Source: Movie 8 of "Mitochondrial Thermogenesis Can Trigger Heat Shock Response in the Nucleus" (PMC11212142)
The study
The authors treat cultured mammalian cells with FCCP, a protonophore that carries protons into the mitochondrial matrix and uncouples respiration from ATP synthesis. They ask whether heat made by mitochondria affects HSF1, a heat-sensitive transcription factor that acts in the nucleus.

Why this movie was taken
It is one of several live recordings of the same reporter in different cell lines. Here the cells are human U2OS cells stably expressing HSF1-EGFP (green, shows where HSF1 is). Single panel, fluorescence only. From 0 to 30 min the cells are in normal growth medium; from 30 to 67 min they are in medium with FCCP (100 µM in the paper's other experiments; not stated for this movie). The printed zero-based clock runs from 0 to about 67 min over 67 frames, so about 1 min per frame. Scale bar 50 µm. The movie was identified from file order and the printed clock.

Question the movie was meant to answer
Does the distribution of HSF1-EGFP within the cells change after the switch to FCCP medium and, if so, how and when?

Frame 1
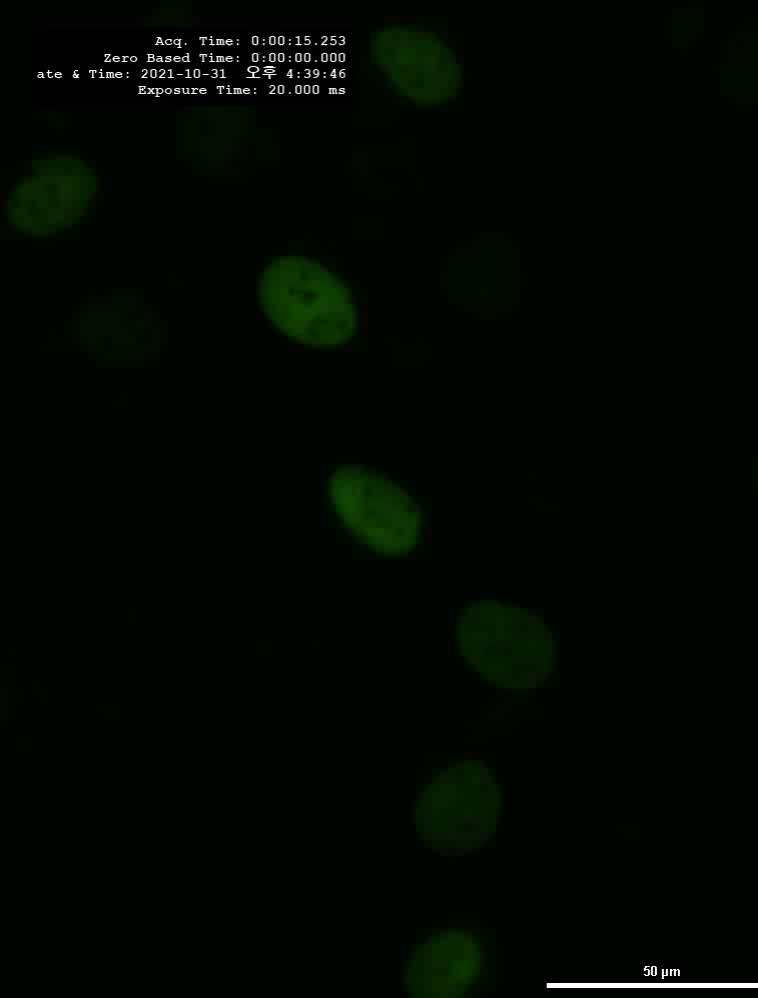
These U2OS cells are unstressed, and their HSF1-EGFP sits almost entirely in the nucleus, spread through the nucleoplasm without bright foci. The smooth oval nuclei stand out while the cytoplasm is barely detectable. The small dark gaps, clearest in the two brightest nuclei, are probably nucleoli, which exclude the protein. Nuclei differ several-fold in brightness, most likely because cells express different amounts of the reporter, though focus may dim the faintest ones.

From other work, resting HSF1 is largely an inactive monomer restrained by chaperones such as HSP70 and HSP90. Heat or misfolded protein draws those chaperones away and heat favours HSF1 trimerization directly; trimers bind heat shock elements and switch on chaperone genes. In heat-shocked human cells, HSF1 also gathers on satellite III repeats as nuclear stress bodies, a few bright foci per nucleus.

FCCP will let protons re-enter the matrix without passing through ATP synthase, so respiration speeds up and its energy is released as heat. If that heat activates HSF1, the diffuse pool could condense into foci. ATP loss or proteotoxic stress could do the same, so HSF1 redistribution alone would not identify heat as the trigger. The first 30 minutes supply the baseline.

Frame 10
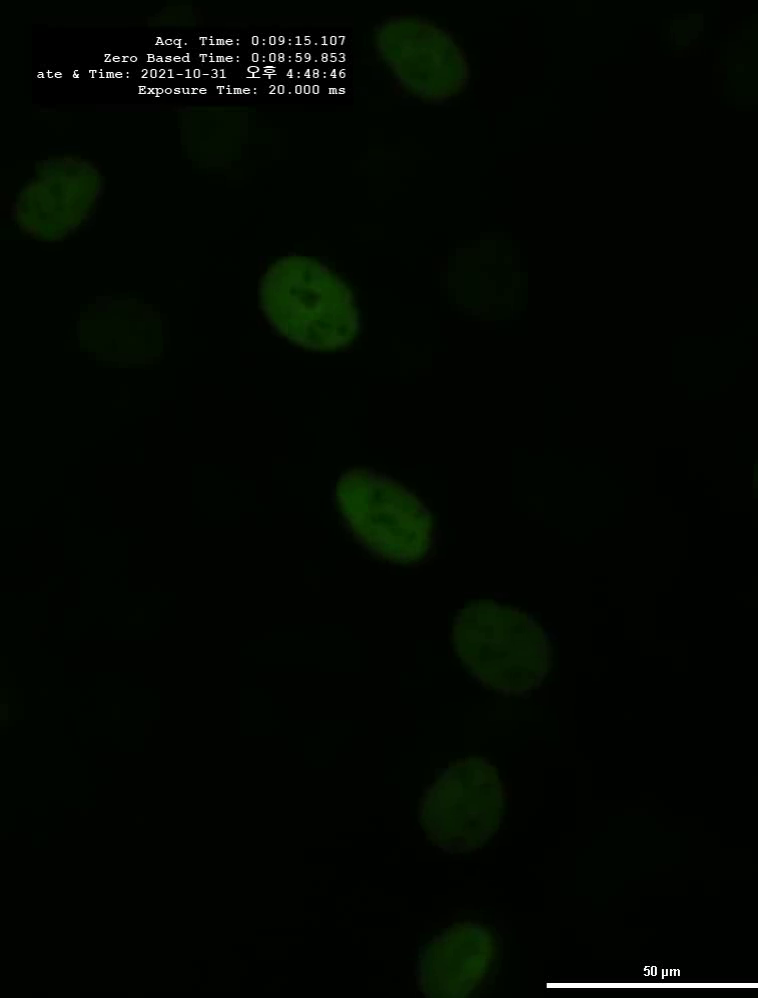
HSF1-EGFP stays in its resting state through the first nine minutes in normal medium: it remains nuclear and diffuse in every cell, no bright foci appear, and the cytoplasm stays barely detectable. The two brightest nuclei dim by about 7% but also widen by about 5%, so each keeps nearly the same total HSF1-EGFP. They are probably flattening, though a small focus shift could look similar; bleaching or protein loss would have lowered the total. Repeated illumination has thus caused no visible stress redistribution. That makes light exposure a less likely explanation for any later change, though it does not rule out a slow cumulative effect.

The HSF1-poor gaps persist in the brightest nucleus and change only slightly in outline, which fits nucleoli in a slowly turning or reshaping nucleus. Neighbouring nuclei shift by up to about 3 µm in different directions, while the brightest hardly moves. Stage drift alone would carry them together, so the cells are probably crawling or repositioning their nuclei, as adherent U2OS cells do at rest.

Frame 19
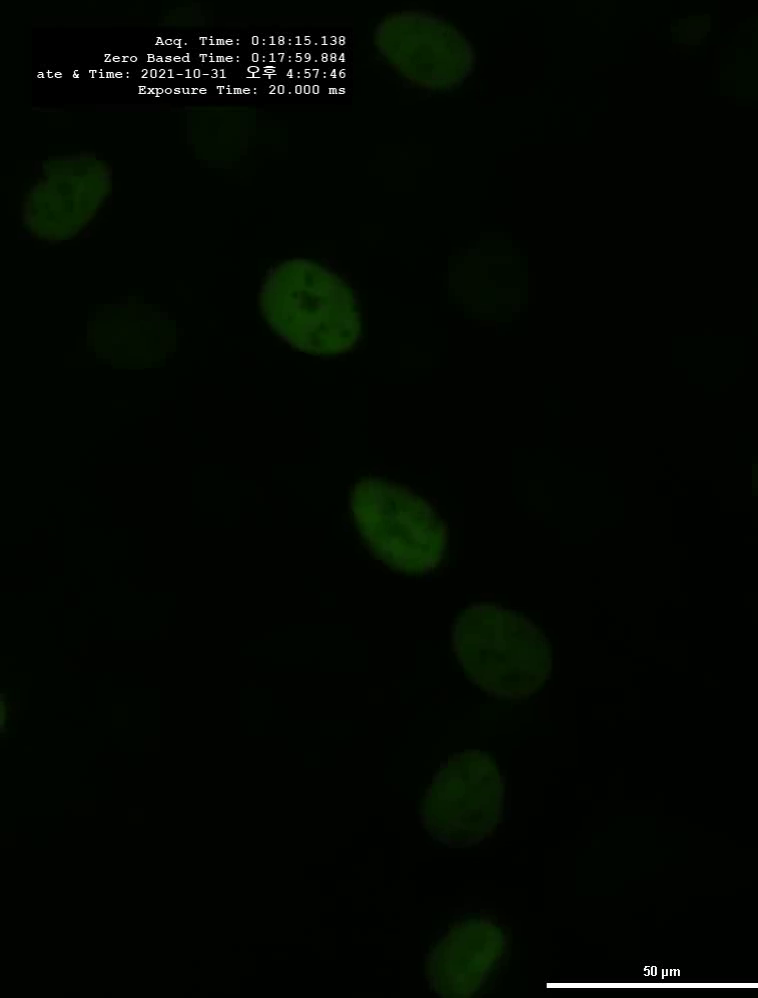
HSF1 remains in its resting distribution at 18 minutes: HSF1-EGFP is still diffuse in the nucleoplasm of every visible nucleus, with no bright foci and barely any cytoplasmic signal. The two brightest nuclei dim by a further 5% or so as they go on widening slightly, and their total HSF1-EGFP again hardly changes, so twice the light exposure has still not visibly stressed the cells or clearly bleached the reporter. The brightest nucleus keeps the same set of HSF1-poor gaps, which supports stable structures such as nucleoli.

What changes is cell position. The second-brightest nucleus moves steadily about 4 µm away from the brightest one, roughly 0.4 µm per minute, while the brightest shifts only about 1 µm. The uppermost nucleus tilts slightly, and part of another nucleus is edging into the field at the left. These unequal movements strengthen the case for crawling, probably actin-driven, over stage drift, and suggest the cells are healthy before FCCP. Diffuse nuclear HSF1 is thus a stable baseline so far.

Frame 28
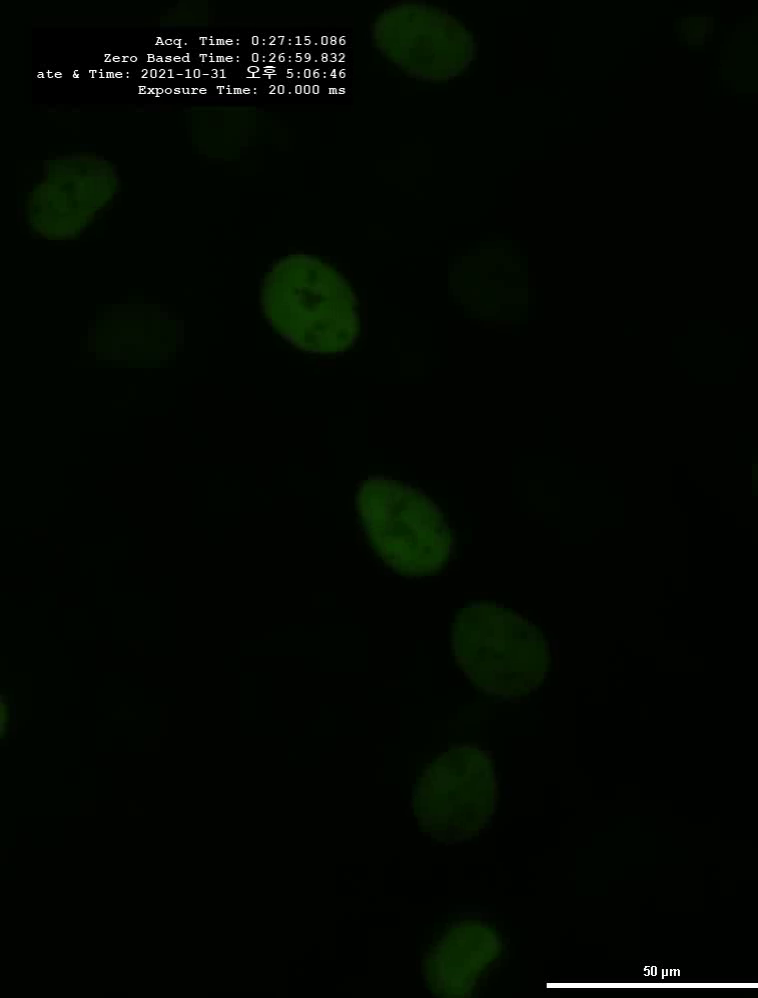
HSF1 is still in its resting distribution at 27 minutes, in the last view before the scheduled switch to FCCP. HSF1-EGFP fills the nucleoplasm of every visible nucleus without bright foci, the cytoplasm stays barely detectable, and the brightest nucleus keeps the same HSF1-poor gaps. Neither the reporter's expression nor nearly half an hour of imaging has visibly driven HSF1 into foci, so an abrupt change after 30 minutes would point to the medium switch.

The cells keep repositioning their nuclei at different rates. The second-brightest nucleus slows to roughly 0.15 µm per minute, so its earlier drift was not sustained, while two others move about 2 µm in different directions. The lowest nucleus becomes more indented on one side, yet its HSF1 remains diffuse. Cytoskeletal forces, or a centrosome and Golgi lying against the envelope, probably bend it. Such reshaping is thus part of the baseline and should not by itself be read as an FCCP effect.

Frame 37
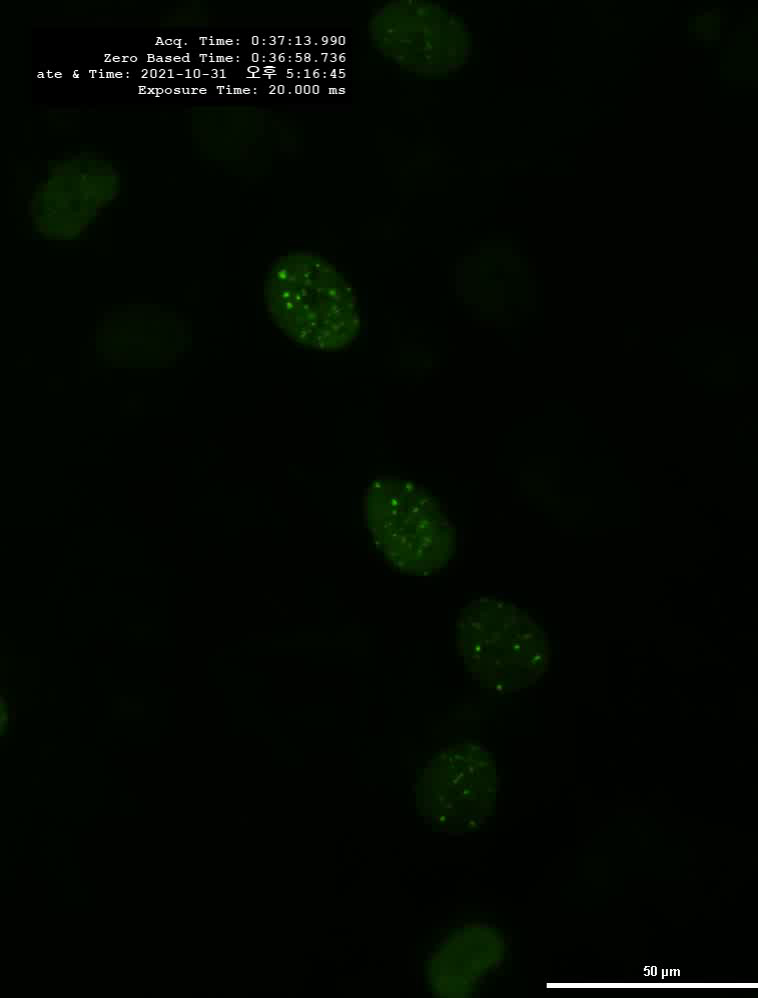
HSF1 leaves its resting state within minutes of the scheduled FCCP switch: HSF1-EGFP condenses from the nucleoplasm into bright foci. It is still essentially diffuse at 33 minutes. Faint foci appear at about 34, clearest in the brightest nucleus, and four nuclei have some by 35. By 37 those four carry about eight to two dozen clear foci each, and the uppermost nucleus shows its first faint ones. The nucleoplasm between foci dims, so existing HSF1 is being gathered; this is also too fast to need new reporter synthesis.

One image is skipped just before 30 minutes and most nuclei then shift the same way, which suggests handling for the switch and a lag of about four to six minutes. The lag probably covers FCCP entry, uncoupling, and HSF1 release and trimerization. The two brightest nuclei dim by about 5 to 8% at 31, before any foci, perhaps because acidification quenches EGFP or handling shifts focus. The foci may be nuclear stress bodies or smaller condensates, which HSF1-EGFP alone cannot distinguish. The abrupt change implicates the switch, but not heat over ATP loss, acidification or medium handling.

The lowest nucleus stays diffuse and the upper-left one nearly so, despite being brighter than two responders, so reporter level alone does not set the timing.

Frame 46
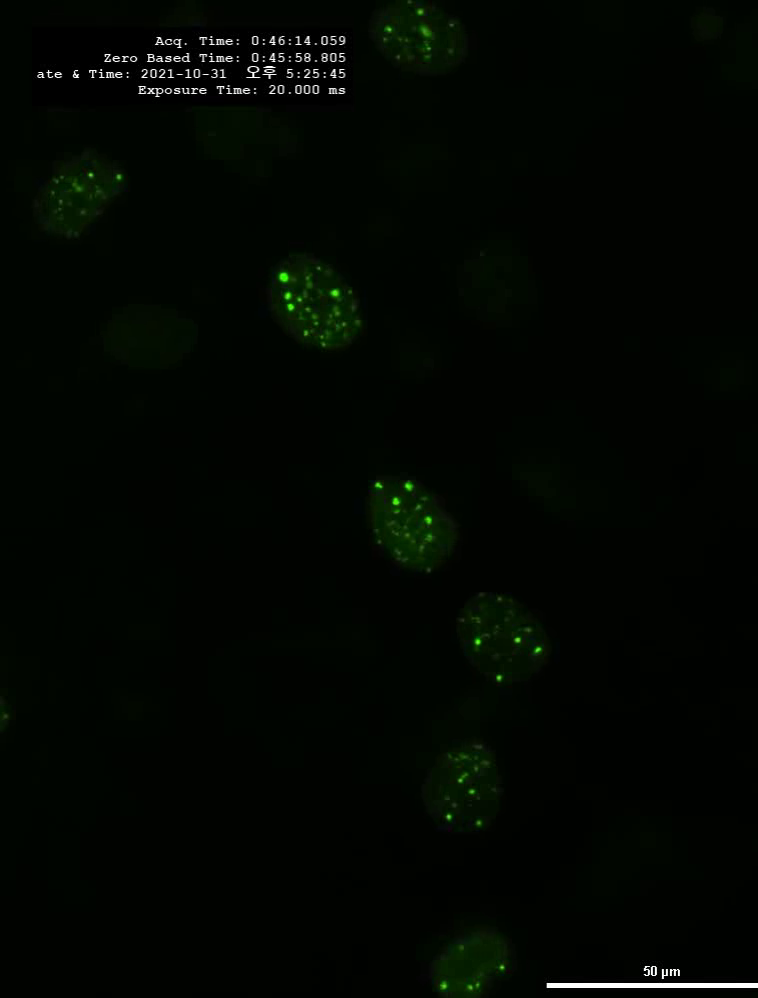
HSF1 activation is spreading to the slower cells, while the early responders mainly enlarge foci they already had. The lowest nucleus, diffuse at 37 minutes, shows small foci by about 39 to 41 and distinct ones by 46, as does the nucleus at upper left. The lowest cell was therefore late rather than unresponsive, and its dimming nucleoplasm argues against a focus effect alone. Such delays probably reflect differences in chaperone reserve or mitochondrial activity.

In the early responders, HSF1-EGFP keeps draining from the nucleoplasm into foci that hold their relative positions, with the largest reaching about 2 µm. Growth is clearest up to about 43 minutes, then slows. A few foci, four in one nucleus, outgrow many small ones without moving together, so HSF1 is probably accumulating at fixed chromatin sites. The upper-left nucleus is the exception: adjacent foci there grow into one irregular patch, probably by enlarging until they touch. Fixed sites favour nuclear stress bodies on satellite III repeats for the large foci, though no DNA marker confirms it, and the trigger remains unresolved.

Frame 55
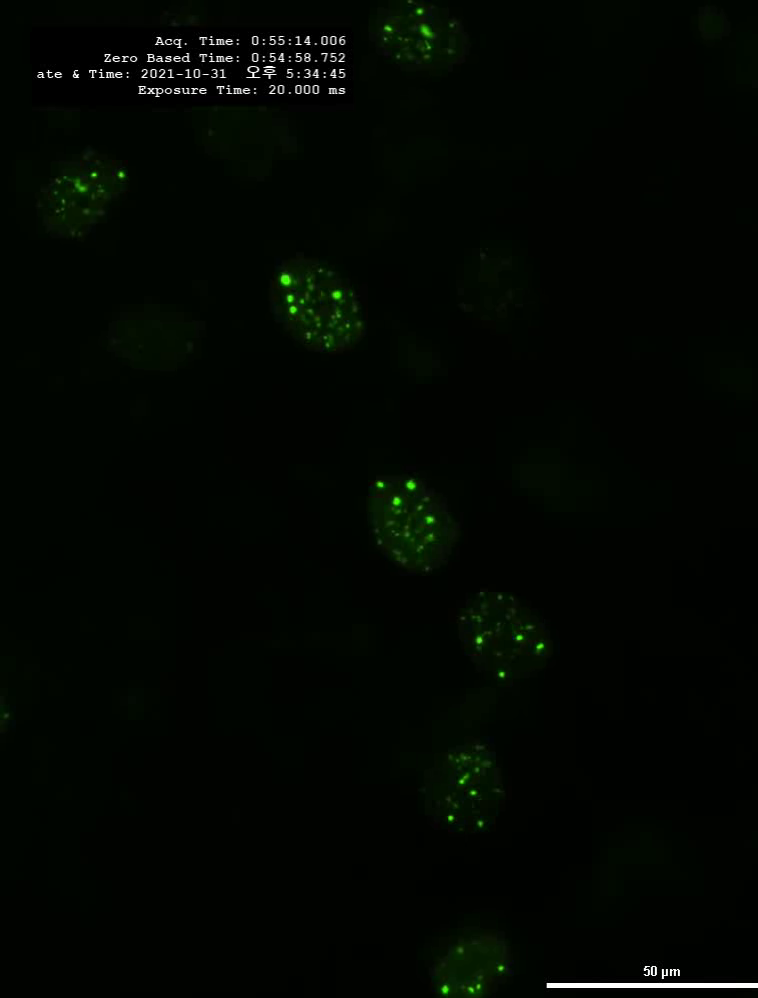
HSF1 now feeds the largest foci rather than making new ones in the strong reporter cells. Foci keep nearly the same number and relative positions, but the largest gain about 15 to 20% in three early responders and 30 to 40% in the other strong cells, likely an underestimate where they saturate. Most small foci stop growing by about 49 minutes, and the nucleoplasm loses a little more HSF1-EGFP. In heat-shocked HeLa cells, HSF1 in stress bodies exchanges with a half-time of about a minute (PMC3704536), so large sites probably grow by binding more of a shared pool.

Of the two dim nuclei flanking the brightest cell, one shows a speck at about 46 minutes and the other from about 49. Low HSF1 may slow assembly, or foci may only now exceed detection; the coarse recording of dim cells makes these latest possible times.

Faint cytoplasmic patches also brighten, mainly in cells with little nuclear reporter and hardly beside the brightest cell, which does not look like HSF1 export. FCCP raises green flavoprotein fluorescence in mouse cortex (PMC6125806), so oxidized mitochondrial flavins may explain it.

No foci dissolve about 25 minutes after the switch, so stress probably continues. Nuclei shift less than about 0.7 µm in nine minutes, in differing directions. Crawling may have slowed as ATP fell, though one cell was slowing before FCCP.

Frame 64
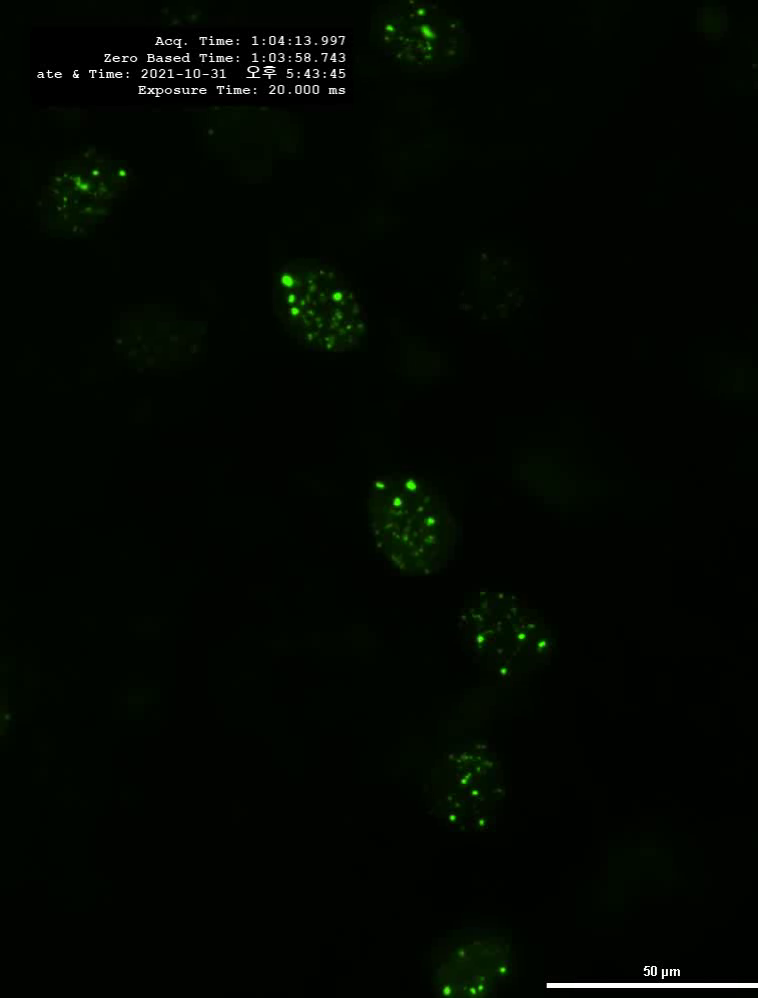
HSF1 activation settles into its plateau in this interval: the largest foci gain roughly another 5 to 15% until about 61 minutes and then hold, in the same relative positions and without dissolving. Small foci mostly hold, and in the two brightest nuclei they fade slightly, so large sites may still be drawing HSF1 from the shared pool, though a small focus change could dim small foci too. The nucleoplasm barely dims further, so binding and release are probably close to balance. In other work, newly made HSP70 and other chaperones help switch HSF1 off. That feedback has not visibly dispersed the foci, perhaps because FCCP stress persists or ATP shortage limits chaperone synthesis and function.

The two dim nuclei flanking the brightest cell now show several more distinct specks, clear by 61 minutes. HSF1 can therefore also condense where the reporter is scarce, though coarse recording of dim cells leaves their true start uncertain.

Nuclei still shift by only about 0.5 µm in most cells, consistent with reduced crawling. HSF1 relocation within the nucleus thus follows the switch and lasts, but its cause, heat or another effect of uncoupling, remains untested here.

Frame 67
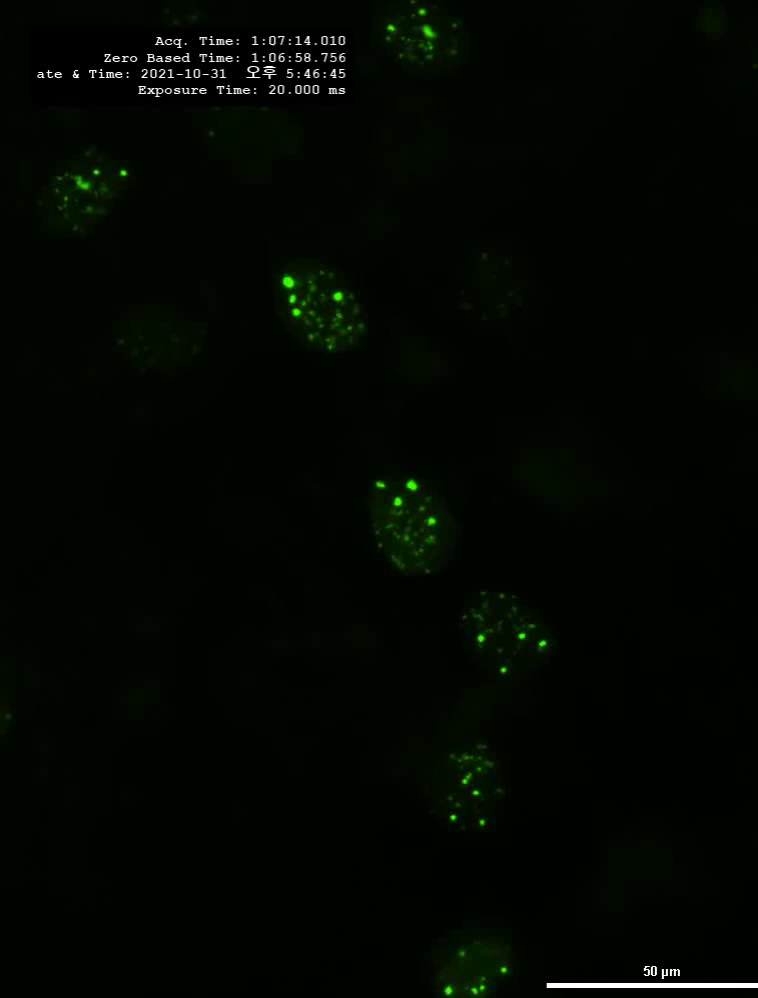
HSF1 stays at its plateau to the end of the recording, about 37 minutes after the scheduled switch. Over these three minutes the strong reporter cells keep the same large and small foci in the same arrangement, with no clear growth, merging or dispersal. The dim cells hold their faint specks without clearly gaining more, so their slow response may be levelling off too, though three minutes is too short to be sure. Nuclei shift by no more than about 0.5 µm, mostly together, which looks like drift and gives no sign that crawling has resumed.

HSF1-EGFP has thus remained nuclear throughout, moving from a diffuse pool into lasting foci that began about four minutes after the switch and were largely built within 10 to 15 minutes in the early responders. The foci suggest HSF1 activation, but the movie does not measure chaperone transcription, nor whether the response would reverse after FCCP washout.

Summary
HSF1 is normally held inactive by chaperones. From other work, heat or misfolded protein releases it to form trimers that bind DNA and switch on chaperone genes. In these U2OS cells, HSF1-EGFP stayed nuclear and diffuse in normal medium, still without foci at 33 minutes, about three minutes after the scheduled FCCP switch. Faint foci appeared at about 34 minutes, and by 37 four nuclei carried many and a fifth its first faint ones. The nucleoplasm dimmed as foci brightened, so existing HSF1 was being gathered. Slower cells followed at about 39 to 46 minutes, and specks became detectable in very dim nuclei from about 46 to 49. Foci grew in place, fastest until 43 minutes, which suggests anchoring to chromatin; only in one nucleus did neighbours grow into a joint patch. Most small foci stopped growing by about 49 minutes, while the largest kept gaining until about 61 and then held to 67. No foci dispersed. Stress probably persisted, or chaperone feedback could not yet release HSF1.

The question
Yes: HSF1-EGFP changes from a diffuse nuclear pool into lasting nuclear foci, beginning about four minutes after the scheduled switch, or up to six if medium was changed in the imaging gap just before 30 minutes. It does not clearly leave the nucleus: faint cytoplasmic patches brighten late, but mainly in cells with little nuclear reporter, and may be flavin autofluorescence. The frames at 0 and 18 minutes show the diffuse baseline, 37 early foci, and 55 and 67 the mature pattern. In a companion recording of the same reporter, foci also appeared about five minutes after FCCP and vanished within about 15 minutes of washout, which argues against handling alone. The cause is answered only partly: there is no vehicle control, temperature probe or ATP measurement here, so heat, ATP loss, acidification and proteotoxic stress all remain possible. Transcription was not measured either, and in other U2OS work HSF1 foci induced by different stresses differ greatly in satellite III RNA output (PMC12918812).

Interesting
First, a few foci far outgrow many small ones and keep growing after the small ones stop. The large ones may be stress bodies on satellite III repeats, the small ones secondary stress bodies, which multiply with HSF1 level in cancer cells (PMC7889540), or other condensates. The size difference is clear, the identity uncertain. Satellite III DNA FISH and photobleaching of large and small foci would test whether large sites hold HSF1 longer.

Second, the lowest and upper-left nuclei responded minutes later than dimmer neighbours, so reporter level alone does not set timing. Chaperone reserve or mitochondrial activity may. I am fairly sure of the delay, though soft focus in the lowest could exaggerate it. Imaging membrane potential and HSP70 levels in the same cells, with z-stacks, would test it.

Third, several large foci lie near the nuclear edge, perhaps because their repeats sit in peripheral heterochromatin. Confidence is low, since these are single-plane views of few nuclei. Confocal stacks with a lamin marker, compared with randomized positions, would test it.

